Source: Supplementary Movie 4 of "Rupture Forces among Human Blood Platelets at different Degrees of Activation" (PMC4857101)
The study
The authors use single-cell force spectroscopy to measure forces between pairs of human platelets. To choose coatings for the cantilever and the substrate, they compare how platelets respond to glass coated with poly-L-lysine, fibronectin or two kinds of collagen.

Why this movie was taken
It is one of four calcium-imaging movies, one per coating; this one is on collagen G (acid-soluble calfskin collagen type I, 50 µg/ml). Washed platelets from healthy donors were loaded with the calcium indicator Fluo-4 AM, pipetted onto the coated glass-bottom dish and filmed at room temperature by confocal microscopy. Single panel: Fluo-4 signal in false colour (printed bar: low = dark blue/purple, high = yellow/white) over a grey image, apparently transmitted light, in which bright white does not by itself mean high calcium. The printed clock runs from 0:00 to about 15:00 min; 138 frames, about 6.6 s apart (methods state 6 s). Scale bar 10 µm.

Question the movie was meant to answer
How do calcium signal and shape of platelets behave over 15 min on this coating?

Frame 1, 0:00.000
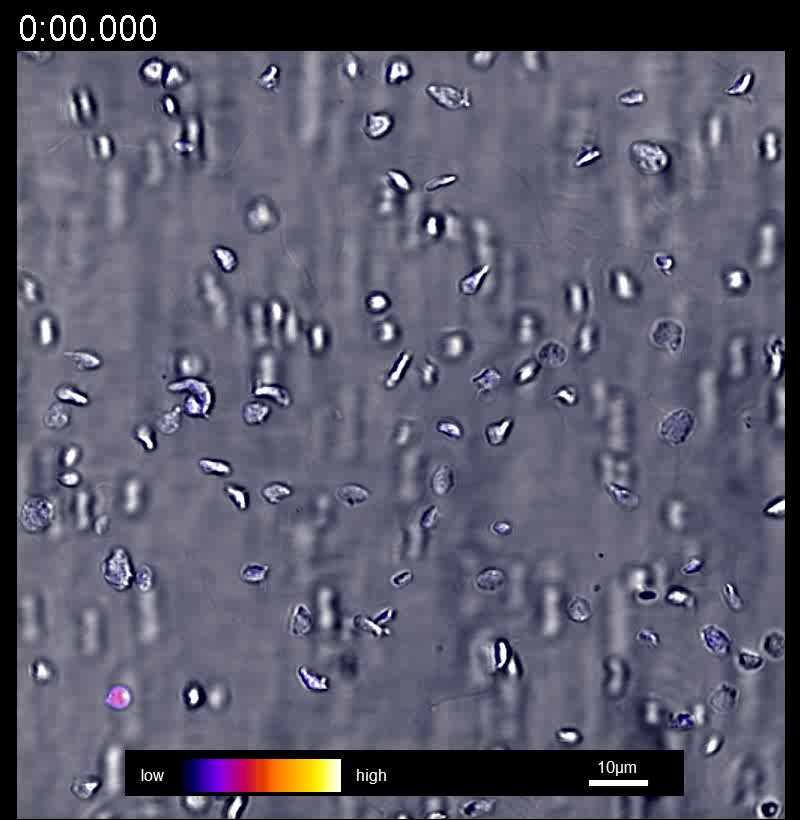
Human platelets are settling onto collagen type I, the matrix protein they meet when a vessel wall is torn. A platelet has no nucleus, but it carries granules, an actin-microtubule cytoskeleton and a calcium store, the dense tubular system. From other work, integrin α2β1 anchors platelets to collagen, while GPVI signals through Syk and PLCγ2 to make IP3. IP3 empties the store and opens calcium entry across the plasma membrane. The calcium rise then promotes integrin activation, secretion and shape change. Acid-soluble collagen is often less fibrillar, and GPVI binds non-fibrous collagen much less strongly than fibres (PMC5347898), so this movie tests how far adhesion here drives calcium signalling and spreading.

At clock zero the population is mixed and mostly quiet. Many platelets are still blurred above the focal plane, probably suspended or sedimenting. In focus are compact or elongated cells, some probably discs seen on edge, beside flatter, granular cells up to about 6.5 µm wide, which could be discs seen face on or cells that have begun spreading; one frame cannot tell. Nearly all show low Fluo-4 signal. One smooth, round platelet at lower left already has intermediate calcium. It could be strongly activated or have a damaged membrane; whether its signal oscillates, persists or fades will help distinguish these. Faint thin lines on the glass may be collagen fibrils.

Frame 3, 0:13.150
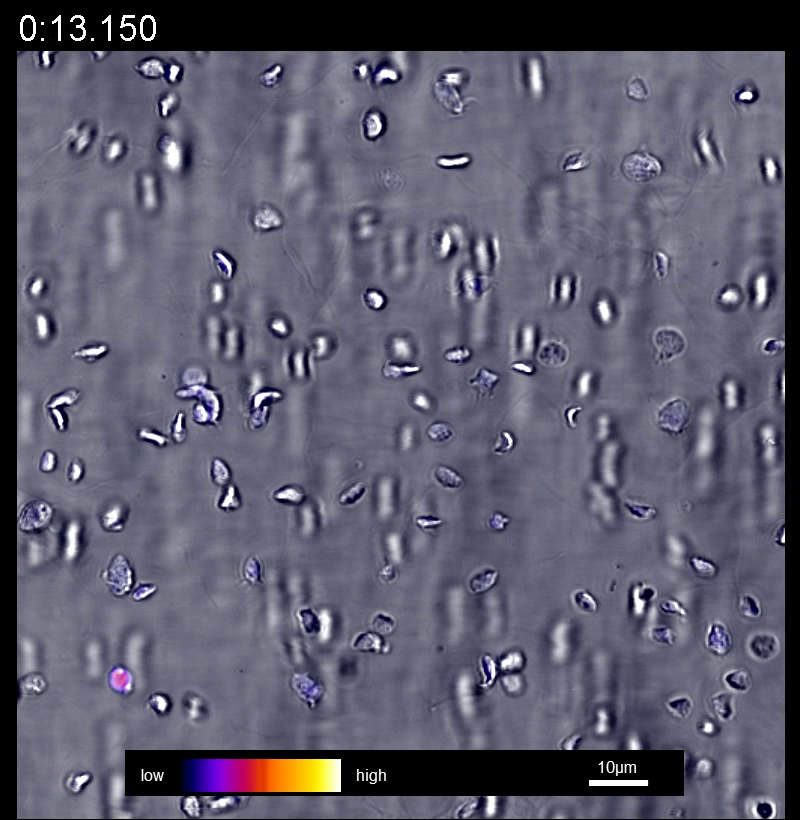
Most platelets here are still only loosely held, so collagen contact has not yet become firm adhesion for much of the population. Many rock, slide or flip within seconds. One thin platelet in the upper middle shows its broad face and then its edge again, too fast for spreading and retraction. Even some wide, granular cells turn from round to oval, so breadth alone is not spreading: some are probably discs seen face on.

A few cells hold their place better. One near the centre keeps short points around its margin, probably early filopodia built by actin polymerisation, while its Fluo-4 signal stays low. Such shape change can begin without a large calcium rise, although 6.6 s sampling could miss a brief spike.

No other platelet clearly switches on. The bright round one stays at intermediate calcium in all three frames, yet drifts about 3 µm, so it is not firmly anchored. That persistence favours a sustained elevation over a brief spike, but fits either strong activation or a leaky membrane.

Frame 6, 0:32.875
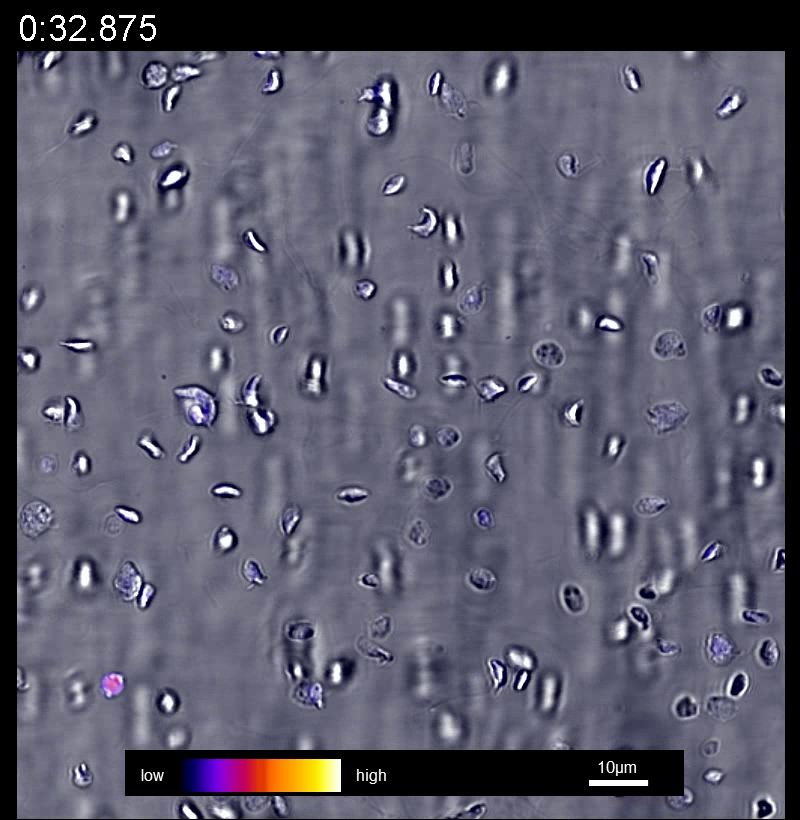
Collagen contact still has not produced a calcium response across the population: over these 20 s no further platelet clearly leaves the low end of the Fluo-4 scale. Adhesion also remains patchy. The widest granular platelet at upper right turns from face to edge within one sampling interval and stays on edge, so its breadth came from a tilting disc and not from spreading.

Several neighbours are better held. To the right of centre, one round, mottled platelet barely moves, and another turns nearly in place with a small projection on its margin. Just below them, a third changes from rounded to ragged-edged, probably through early actin-driven protrusion, though tilting may contribute. The star-shaped platelet also rocks and shifts by about 1 µm, so its points do not yet amount to firm anchorage.

The bright, round platelet keeps its intermediate calcium and drifts another 1–2 µm without visible protrusions. Its steady signal still fits sustained activation or a leaky membrane, but it is not oscillating at this sampling rate.

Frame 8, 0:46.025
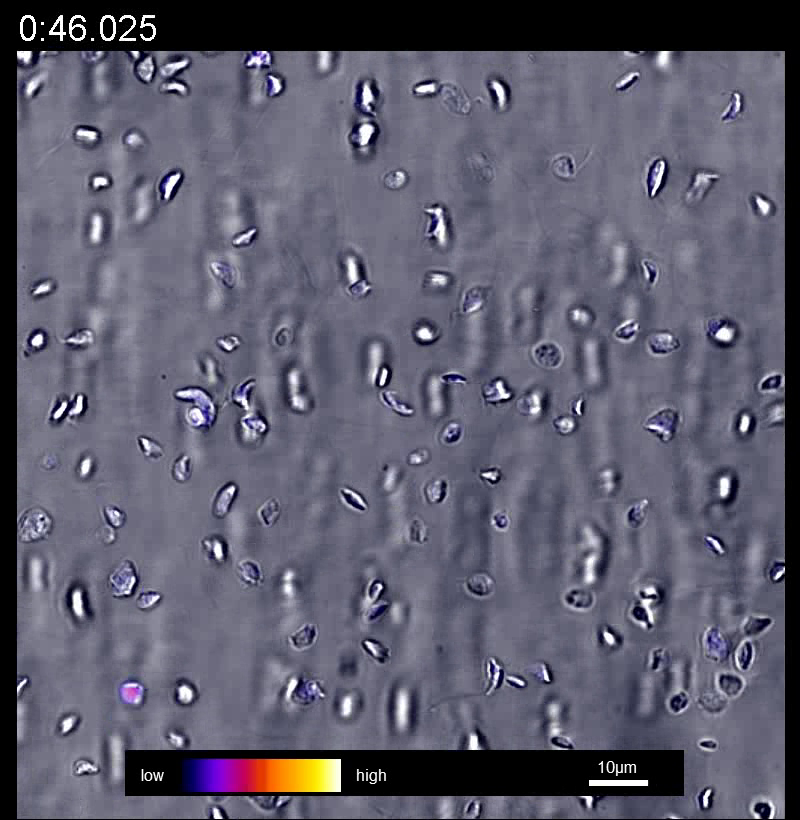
Most platelets are still in weak, reversible contact with the collagen, and calcium remains low across the population. The ragged-edged platelet right of centre shows how unsettled they are: it stays broad at first, then within one sampling interval becomes a narrower triangle with a bright edge. That is probably tilting or folding and not retraction, so my earlier reading of its rough outline as actin-driven protrusion is now weaker. Above it, the platelet with a small projection turns from round to oval, while its mottled neighbour again barely moves. Anchorage therefore differs even between adjacent cells, perhaps through uneven collagen or variable integrin α2β1 engagement.

The high-calcium platelet moves 3.6 µm in one interval and 1.7 µm in the next. Steps this uneven fit a cell jostled by its surroundings as well as one briefly tethered. Its signal stays intermediate, so sustained calcium has not yet secured firm adhesion or obvious spreading. A platelet cut off by the top edge shows slightly raised Fluo-4 signal, but one frame cannot establish a new response.

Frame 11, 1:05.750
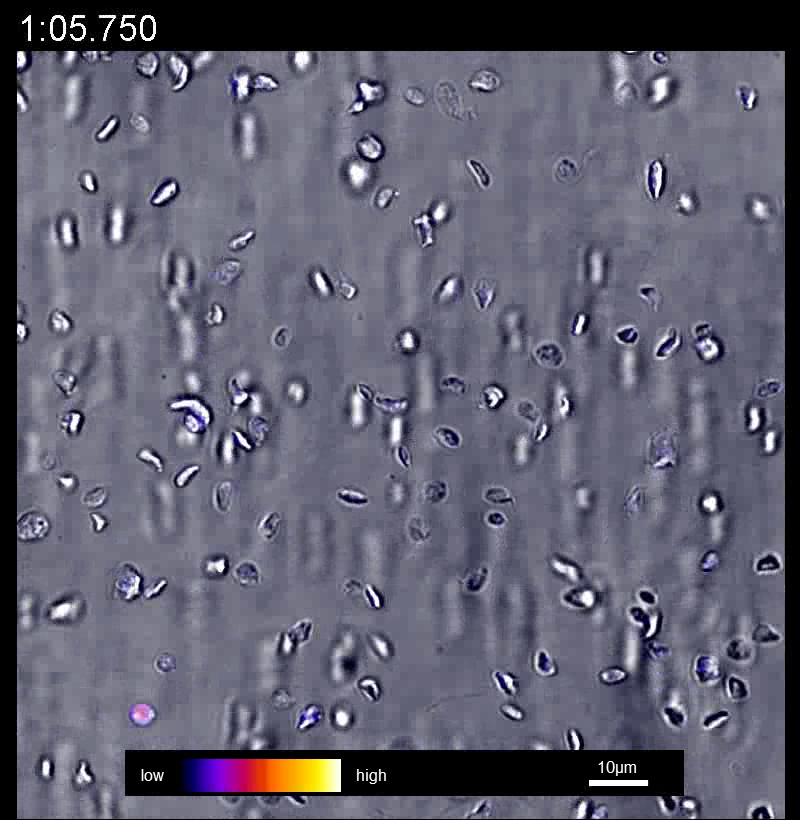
Collagen contact is still giving mostly tethering and rocking, without a calcium response across the population. The ragged-edged platelet right of centre broadens again over these 20 s, from a triangle to a wide sheet with one bright edge, while sliding about 4 µm. A cell that reopens this way was tilted or folded, not retracted, and its drift argues against firm spreading.

Adhesion still differs between cells. The round, mottled platelet keeps both its place and outline, whereas its neighbour with the small projection turns onto its edge. Near the top, a faint, granular platelet also stays put, looking broader and ragged. It may be among the first to flatten, although tilting could explain that too.

The high-calcium platelet creeps another 4 µm, round and at an intermediate signal after more than a minute, so calcium alone has not secured it. The platelet at the top edge, if I have followed the right cell, now reads low; its faint rise was not sustained.

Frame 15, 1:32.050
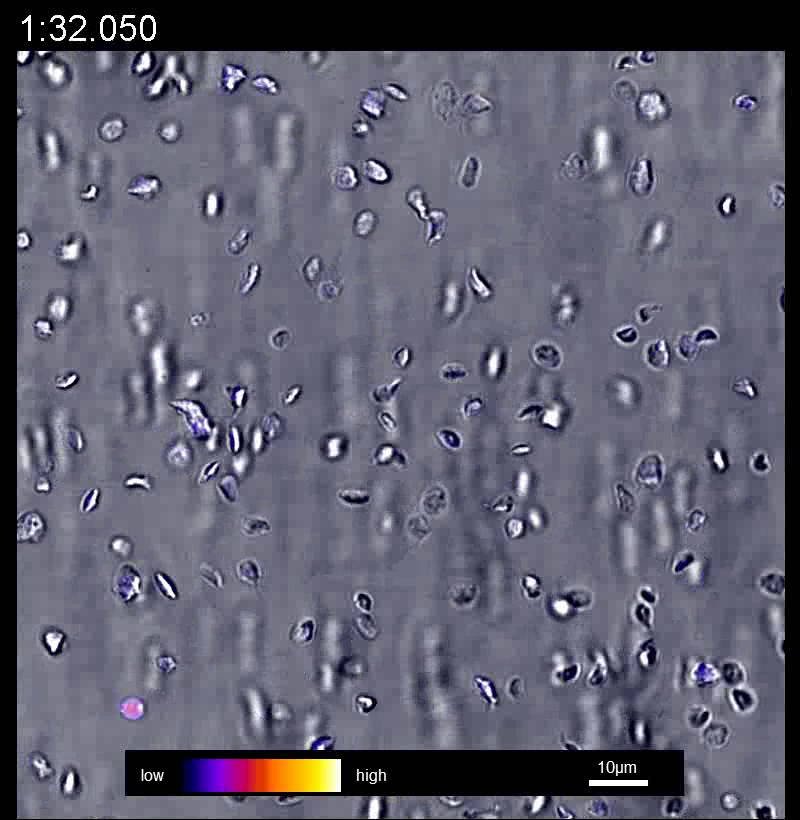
A few platelets are now holding to the collagen with their broad faces, but without a calcium response across the population. The faint, granular platelet near the top keeps its place and wide, ragged outline. Just below the centre, two granular neighbours also hold position over these 26 s. Their persistence makes attachment more likely than chance tilting, and perhaps early flattening, with Fluo-4 still low. Below them, another platelet turns edge-on, then presents a broad face while sliding about 3 µm: a disc lying down, which probably increases the membrane available to α2β1.

Attachment need not begin flat, since one platelet near the centre stays edge-on almost without moving. The ragged-edged platelet narrows, reopens into a smoother oval and slides another 4 µm, so it remains loose.

The high-calcium platelet drifts about 2 µm, still round and intermediate. One platelet at lower right looks slightly brighter at the end, but stays near the low end of the scale; tilting could explain this.

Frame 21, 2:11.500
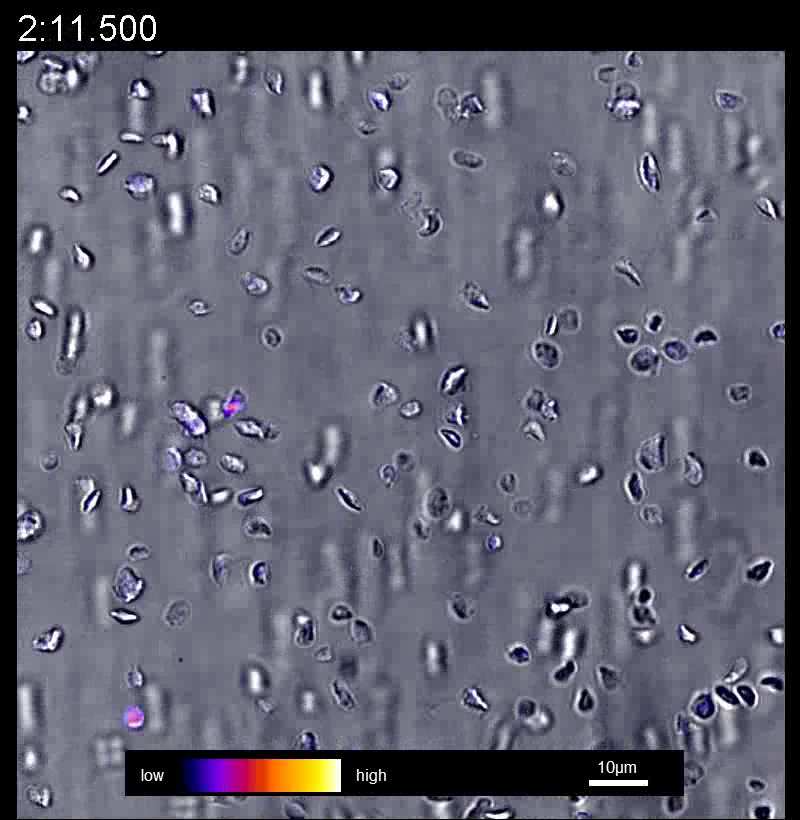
The first clear calcium transient begins in a platelet within the crowded group left of centre. Its Fluo-4 signal is low at 1:58, reaches the orange-to-yellow range by 2:05, and has fallen to magenta-purple by 2:11, still above its neighbours. A rise within one sampling interval followed by a quick decline probably reflects IP3-driven release from the dense tubular system, perhaps with calcium entry, then clearance by SERCA and plasma-membrane pumps. GPVI engagement could trigger it, but so could released ADP or a neighbour's contact. The adjacent platelets stay low, so no wave spreads.

The round platelet instead keeps its intermediate signal and merely wanders within about 2 µm, a sustained elevation unlike this spike.

Anchorage still does not require a visible calcium response: the edge-on platelet near the centre and the upper granular neighbour just below it hold position at low signal. The lower neighbour now looks narrower, so its broad face was probably tilt and not early flattening.

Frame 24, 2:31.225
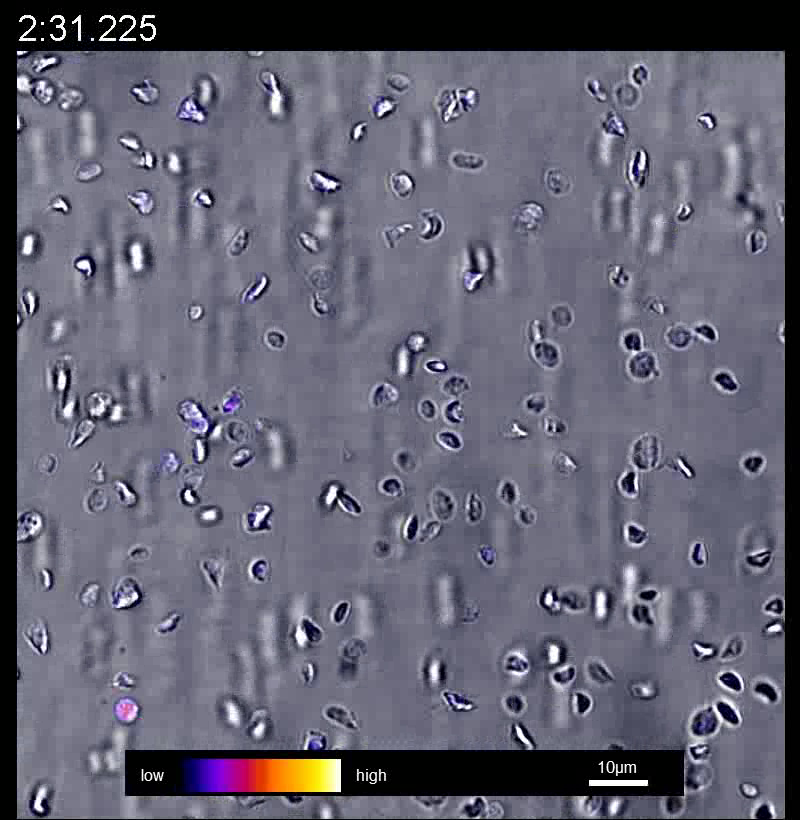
The first responding platelet is clearing its calcium in two phases. Its Fluo-4 signal falls quickly from magenta-range to purple-range values by 2:18, then stays slightly above its neighbours through 2:31, with a small brighter core. Pumps probably removed most of the spike, while weak residual release or calcium entry balances them; slow dye unbinding could add to this tail. The cell stays within about 1 µm and shows no obvious spreading or second spike, so one transient has not visibly remodelled it. No adjacent platelet lights up, which argues against a strong local relay by ADP or thromboxane.

Attachment still varies at low calcium. Above this group, a granular platelet presents a broad oval at 2:18 but is edge-on by 2:24, a flip and not retraction. Nearby, an elongated granular cell and a small round one barely move, probably held by a few collagen contacts.

The round platelet keeps its intermediate signal while wandering within 2 µm, still without visible protrusions.

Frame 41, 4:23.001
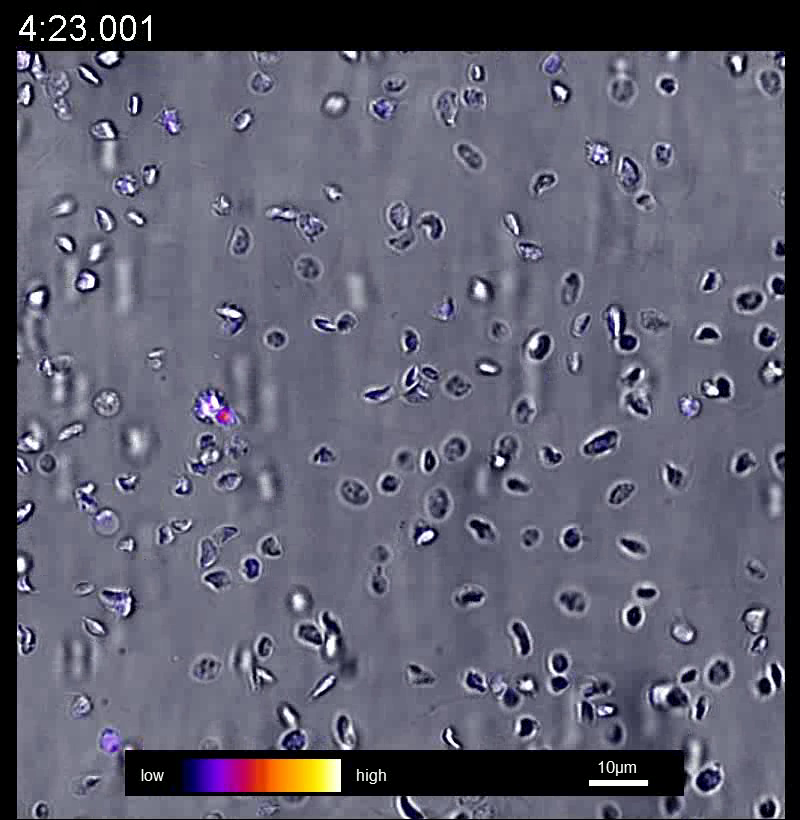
Calcium signalling has become local and repeated. The first responder rises again within one interval, reaching magenta-range Fluo-4 signal by 2:37 and orange-red by 3:10, then holds a raised, compact core through 4:23 as the cell rounds up. Renewed store release plus calcium entry probably sustains this, with actomyosin contraction drawing the cell inward, although rounding also concentrates dye in the light path.

Its wide, granular neighbour, still low at 3:23, is orange-yellow at 3:30 and back near low by 3:43, with a knobbly, spiky margin that persists. That weakens my argument against a local relay: ADP, thromboxane or contact could have passed activation on, but independent collagen signalling remains possible. The two then draw into contact, perhaps a small aggregate starting.

Elsewhere, one platelet at lower right and one in the top-left corner rise only briefly around 3:50. Near the top left, a platelet turns star-shaped by 3:30 and stays so with only slightly raised calcium, which fits true filopodia better than tilting. The round, drifting platelet dims to purple, through calcium clearance, dye loss or the focal plane creeping away from it. Most others remain low.

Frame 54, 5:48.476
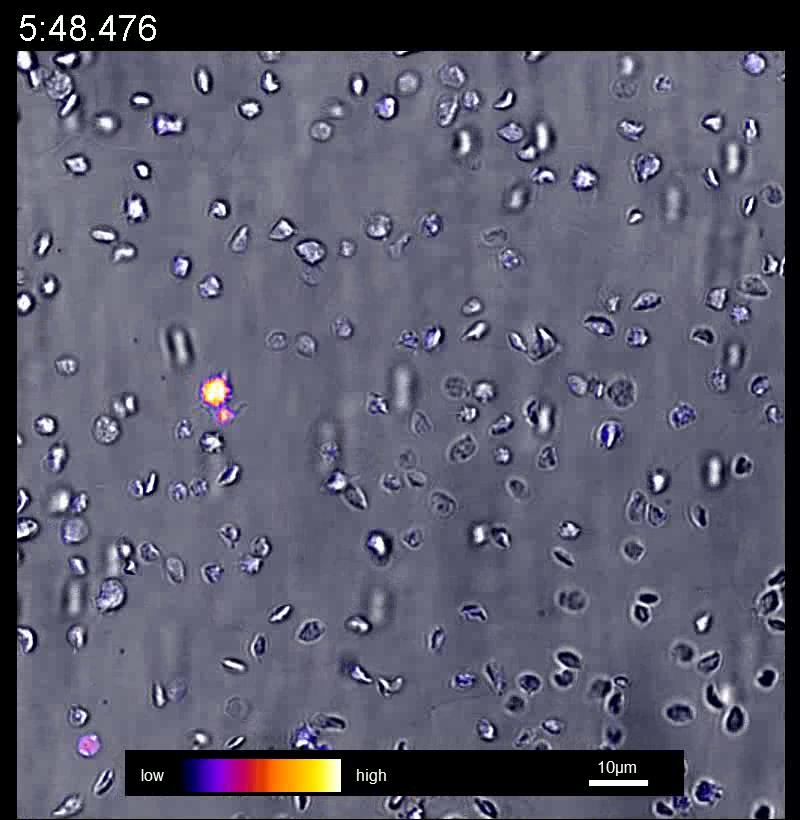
The wide, spiky platelet of the left-hand pair has now entered repeated calcium signalling, while its partner, the first responder, quiets. The spiky cell climbs from low to magenta-range Fluo-4 signal by 4:49 and orange-yellow by 5:02, holds there for about 20 s, drops toward red by 5:35, then reaches yellow-white at 5:48. That slow, fluctuating plateau probably reflects renewed IP3-driven release plus calcium entry outpacing the pumps. The first responder's core falls to purple, then brightens again at 5:48. The two stay in contact, so signals could pass between them, but still no wider aggregate forms.

The round, drifting platelet returns to the magenta range at 4:49, so its earlier dimming was not simply dye loss. It, the spiky cell and the first responder all jump together at 5:48, just as the focal plane steps back after drifting for minutes. Refocusing may therefore explain much of these final rises and some of the preceding fall in the first responder.

Brief signals appear in cells at the left and bottom edges, but most platelets remain low. At lower right, a lobed platelet and an adjacent pair barely move, again showing attachment without a visible calcium response.

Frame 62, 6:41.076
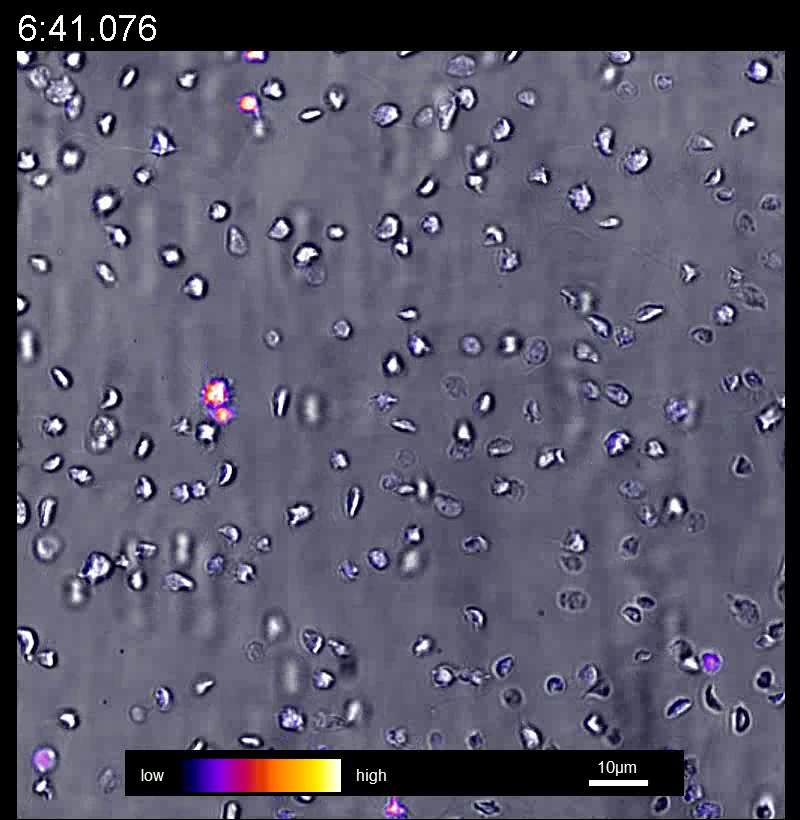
Calcium signalling is now breaking out at several separate sites instead of only in the left-hand pair. Near the top left, a small platelet shows magenta Fluo-4 signal at 6:21 and an orange-to-yellow core by 6:34, and pushes out a stout process as its signal peaks. At lower right, another is raised from 6:14 and has eased to purple by 6:41. Bright cells also appear at the top and bottom edges. Such scattered onsets, with low cells in between, fit individual platelets crossing an activation threshold at different times better than a spreading wave, though dilute ADP or thromboxane could help.

Both members of the pair stay raised together at steady focus, so their calcium really is high, although the jump at 5:48 itself may have been largely refocusing. Sustained calcium entry probably supplements store release here. The star-shaped platelet just below them extends fine spikes at low signal, so proximity has not recruited it.

The round platelet keeps its intermediate signal but drifts about 8 µm, still without firm adhesion or spreading.

